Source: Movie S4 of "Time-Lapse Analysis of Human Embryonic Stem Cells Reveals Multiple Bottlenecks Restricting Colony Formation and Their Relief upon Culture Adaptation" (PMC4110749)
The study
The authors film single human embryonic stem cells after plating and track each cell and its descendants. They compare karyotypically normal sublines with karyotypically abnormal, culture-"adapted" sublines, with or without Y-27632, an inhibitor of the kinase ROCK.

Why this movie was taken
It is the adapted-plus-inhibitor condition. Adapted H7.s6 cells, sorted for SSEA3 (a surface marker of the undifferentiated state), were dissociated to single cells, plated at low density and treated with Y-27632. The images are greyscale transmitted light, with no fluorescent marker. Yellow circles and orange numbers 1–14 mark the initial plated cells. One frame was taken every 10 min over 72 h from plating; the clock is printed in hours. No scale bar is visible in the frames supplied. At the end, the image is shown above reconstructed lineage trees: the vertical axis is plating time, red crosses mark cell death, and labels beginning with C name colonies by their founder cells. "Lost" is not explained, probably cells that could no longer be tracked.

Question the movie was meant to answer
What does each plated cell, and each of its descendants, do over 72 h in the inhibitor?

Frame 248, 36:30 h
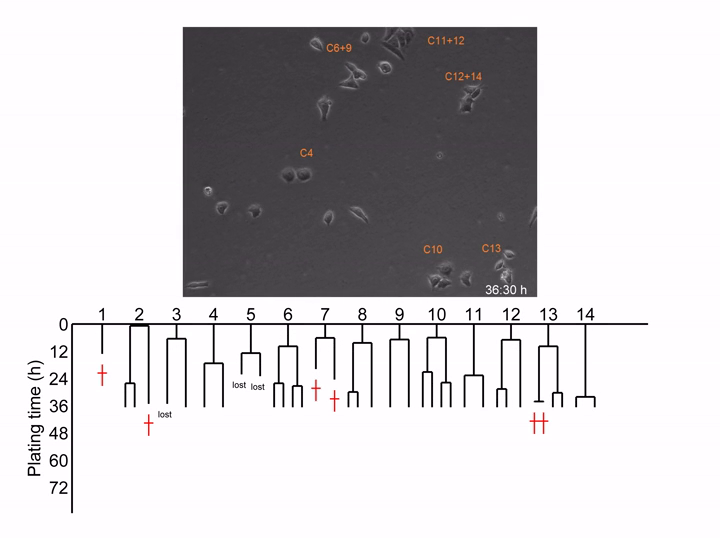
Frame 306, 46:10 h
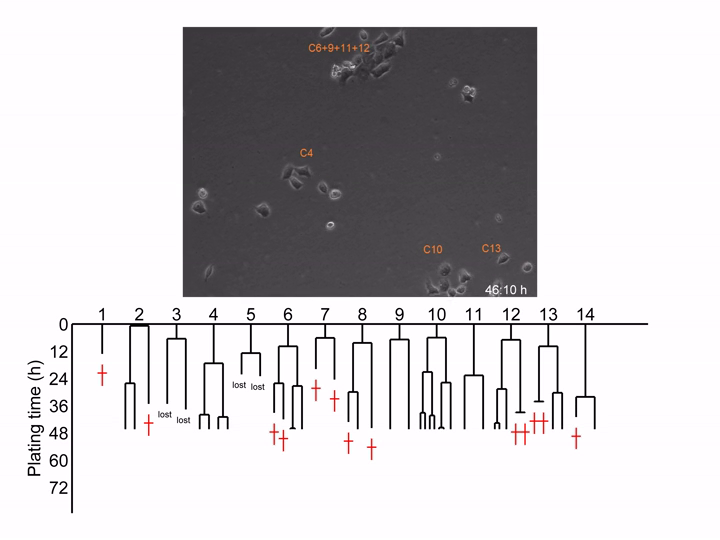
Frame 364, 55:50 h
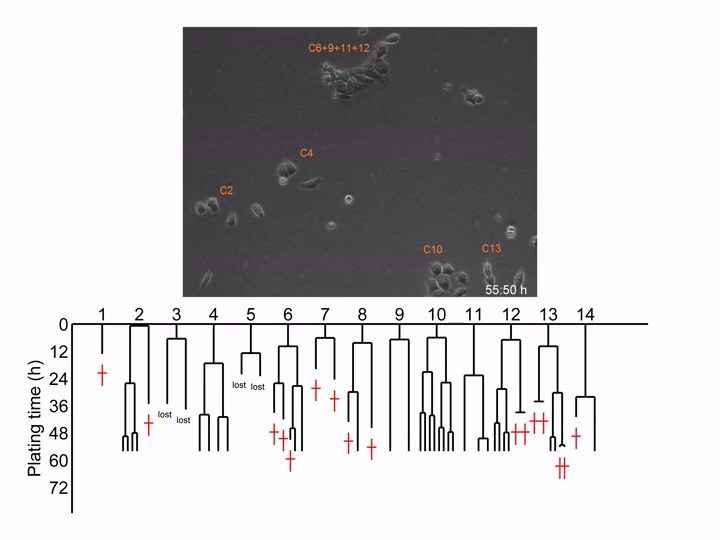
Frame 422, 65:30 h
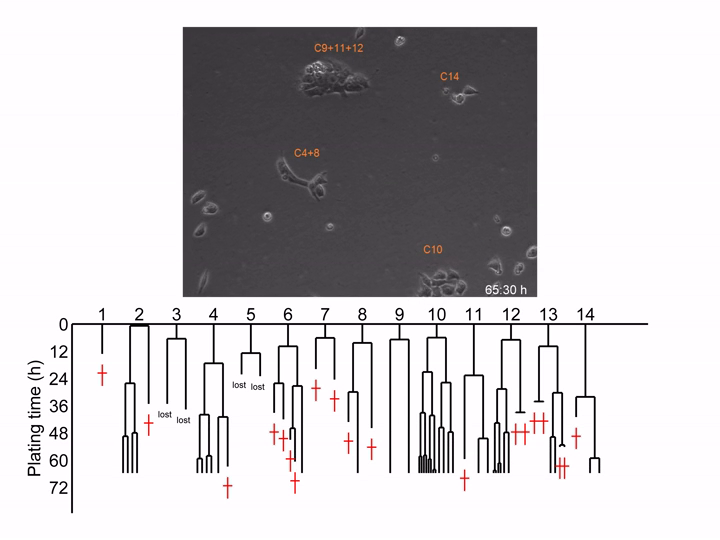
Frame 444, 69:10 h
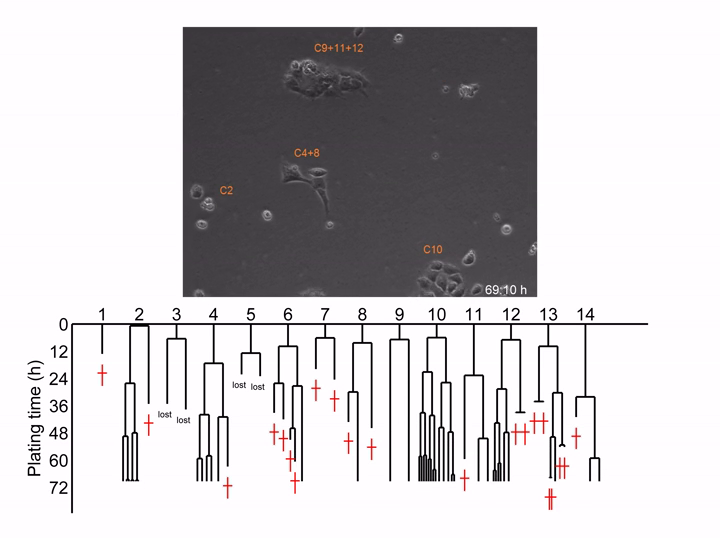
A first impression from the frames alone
Divisions in which both newborn daughters die almost at once, recurring within one family. Seen: five chart divisions end with both progeny crossed out almost immediately. Three are in lineage 13 (about 34, 53-54 and 67:30 h), one in 12 (about 39 h) and one in 2 (about 69:30 h). C10 reaches sixteen cells without a death under the same conditions. Known: mitotic errors are common in human pluripotent cells and can trigger rapid apoptosis. Inference: lineage 13 may carry a heritable lesion, such as a dicentric chromosome, spindle defect or ongoing instability, that kills at mitosis rather than in interphase. Some divisions in the family still succeed, so the defect is only partly penetrant. This mode of loss differs from dissociation-induced death and would be hidden in a final colony count.

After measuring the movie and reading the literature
Failed divisions, not proven to run in families
The tree of drug-treated stem cells shows five of 55 divisions whose two products are marked dead almost at once, three in one family, but only one of the five shows a clear isolated two-cell stage in the pictures, and three in one family is no more than chance would often give.

The test that the heritable reading most needs came out against it, and the direct one, chromatin or karyotype, cannot be run on this movie.

Human embryonic stem cells often die after division, and the source paper counts divisions whose two daughters both die. The first reader noticed five such divisions where death is immediate, three of them in the family of founder 13, and proposed a heritable lesion that kills at mitosis.

The chart is read correctly. Crosses appear at frames 235, 264, 354, 436 and 448, within minutes of their forks, and Fig S1D prints the same pairs. They are 5 of 55 hand-counted divisions: 3 of 7 in family 13, 2 of 48 elsewhere, 0 of 15 in family 10.

The images are less tidy; only one of five shows a clear isolated two-body stage. At 53 h in family 13 a cell rounds, is two-lobed for about 3.5 h, never respreads, and has one outline by 58 h. The sphere stays bright until it dims within one frame at about 69.6 h; neighbouring objects do not change, so this is not focus. It was scored dead about 15 h earlier. A neighbouring successful division respreads within an hour. The 34 h event lies in a crowd already blebbing. The 67.7 h mother is cut off by the field edge. The founder-12 event shows two bodies, then blebs, touching other cells. The founder-2 event becomes three-lobed, then one main body with a bleb, with no clear death. These look like abortive divisions, not ten demonstrated newborn deaths.

Shuffling puts three or more events in one founder 16% of the time, 10-26% under variations; without the unseen event nothing is unusual. In Movie S3 three such pairs fall in three founders, and both movies pooled give p = 0.22. Inheritance is unsupported, though five events give little power.

Immediate pairs are drawn only in the two inhibitor movies, 8 of about 118 divisions against 0 of about 68. That is one field per condition, the p-value passes 0.05 with a modest recount, the paper's pooled counts do not rise with the drug, and Fig 4E shows deaths near 0 h in untreated normal cells. A drug effect on cytokinesis remains untested.

The event class is known: the source plots it, and PMC7355123 describes abortive divisions with both daughters dying. PMC6411485 reports frequent mitotic errors. One pair losing its cleft is all that is left.

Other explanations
1. Heritable lesion in family 13 (first reader). For: 3 of 7, in both daughter branches. Against: permutation 0.10-0.26; one of the three invisible and one crowded; divisions at about 30, 48 and 71 h succeed; no DNA evidence. About 8%.
2. Y-27632 weakens cytokinesis. For: 8 of about 118 divisions in two inhibitor movies, 0 of about 68 in two untreated movies (naive Fisher p = 0.028; adapted only 5/55 versus 0/62, p = 0.021); the 53 h pair loses its cleft; Y-27632 at 100 uM with low-adhesion glass causes division without cytokinesis in a frog cell line. Against: one movie per condition; divisions not independent; with 125 treated divisions p = 0.052; Fig 4E plots many deaths at or near 0 h in untreated normal cells; Fig 4B-C shows no rise in double deaths with the drug; cleft loss seen in 1 event only. About 15% as main contributor; may coexist with the preferred account.
3. Mother died rounded without dividing and blebs were scored as daughters. For: the S3 event, 13 at 34 h, 13 at 67.7 h. Against: two-lobed stage at 53.7 h and two bodies in the 12 event. Possible for up to 3 of 5 events.
4. Drawing artefact: cross height is offset below the branch and does not mark time. But cross onset follows the forks within minutes, so the pairing is not made by drawing. The timing is unreliable in at least one event: the 53 h sphere stayed bright about 15 h after its crosses.
5. Local environment: family 13 sits in a crowded patch at the field edge. Cannot be separated from inheritance.

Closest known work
Nearest: PMC7355123 (opened at passages): low-density human pluripotent cells, lineage trees, "abortive cell divisions involving the death of both daughter cells", linked to mitotic errors from replication stress and reduced by nucleosides. Same event class; differs in cell line, and no family clustering or Y-27632 comparison in the passages read.
PMC4110749 (source, opened): DD divisions defined, counted and drawn; family recurrence not analysed.
PMC6411485 (opened at passages): abnormal mitosis in over 30% of 73 normal hPSC divisions by H2B imaging, with death during division; no family trees in the passages read.
PMC5511046 (opened at passages): ABR depletion in hESCs gives mitotic death and cytokinesis failure; a knockdown.
PMC6412785 (opened at passages): 100 uM Y-27632 plus low-adhesion glass makes Xenopus XTC-YF cells multinucleate; different cell and dose.
PMC6299096 (abstract only): sister fates correlated in cancer lineages.
Left as new: only the unreplicated detail of one pair losing its cleft and staying round for about 12 h before dimming.

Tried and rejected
Drawing delay: onset follows forks within minutes. Family clustering: permutation, sensitivity to miscounting, and pooled S3+S4 pairs, none significant. Clean two-daughter stages in all five: only one isolated. Later fate of the 34 h cluster: identities not assignable. Focus change as the cause of the late dimming at 69.5-69.7 h: rejected, neighbouring objects unchanged. Drug comparison as the main finding: nominal p 0.02-0.05, one field per condition, hand counts, Fig 4B-C and 4E against. The area tracker jumps with focus between frames and its C2 control is unreliable after about frame 454, so visual reading and in-focus frames carried the weight. The S3 event checked was in a dense colony and I could not prove it was the one annotated.

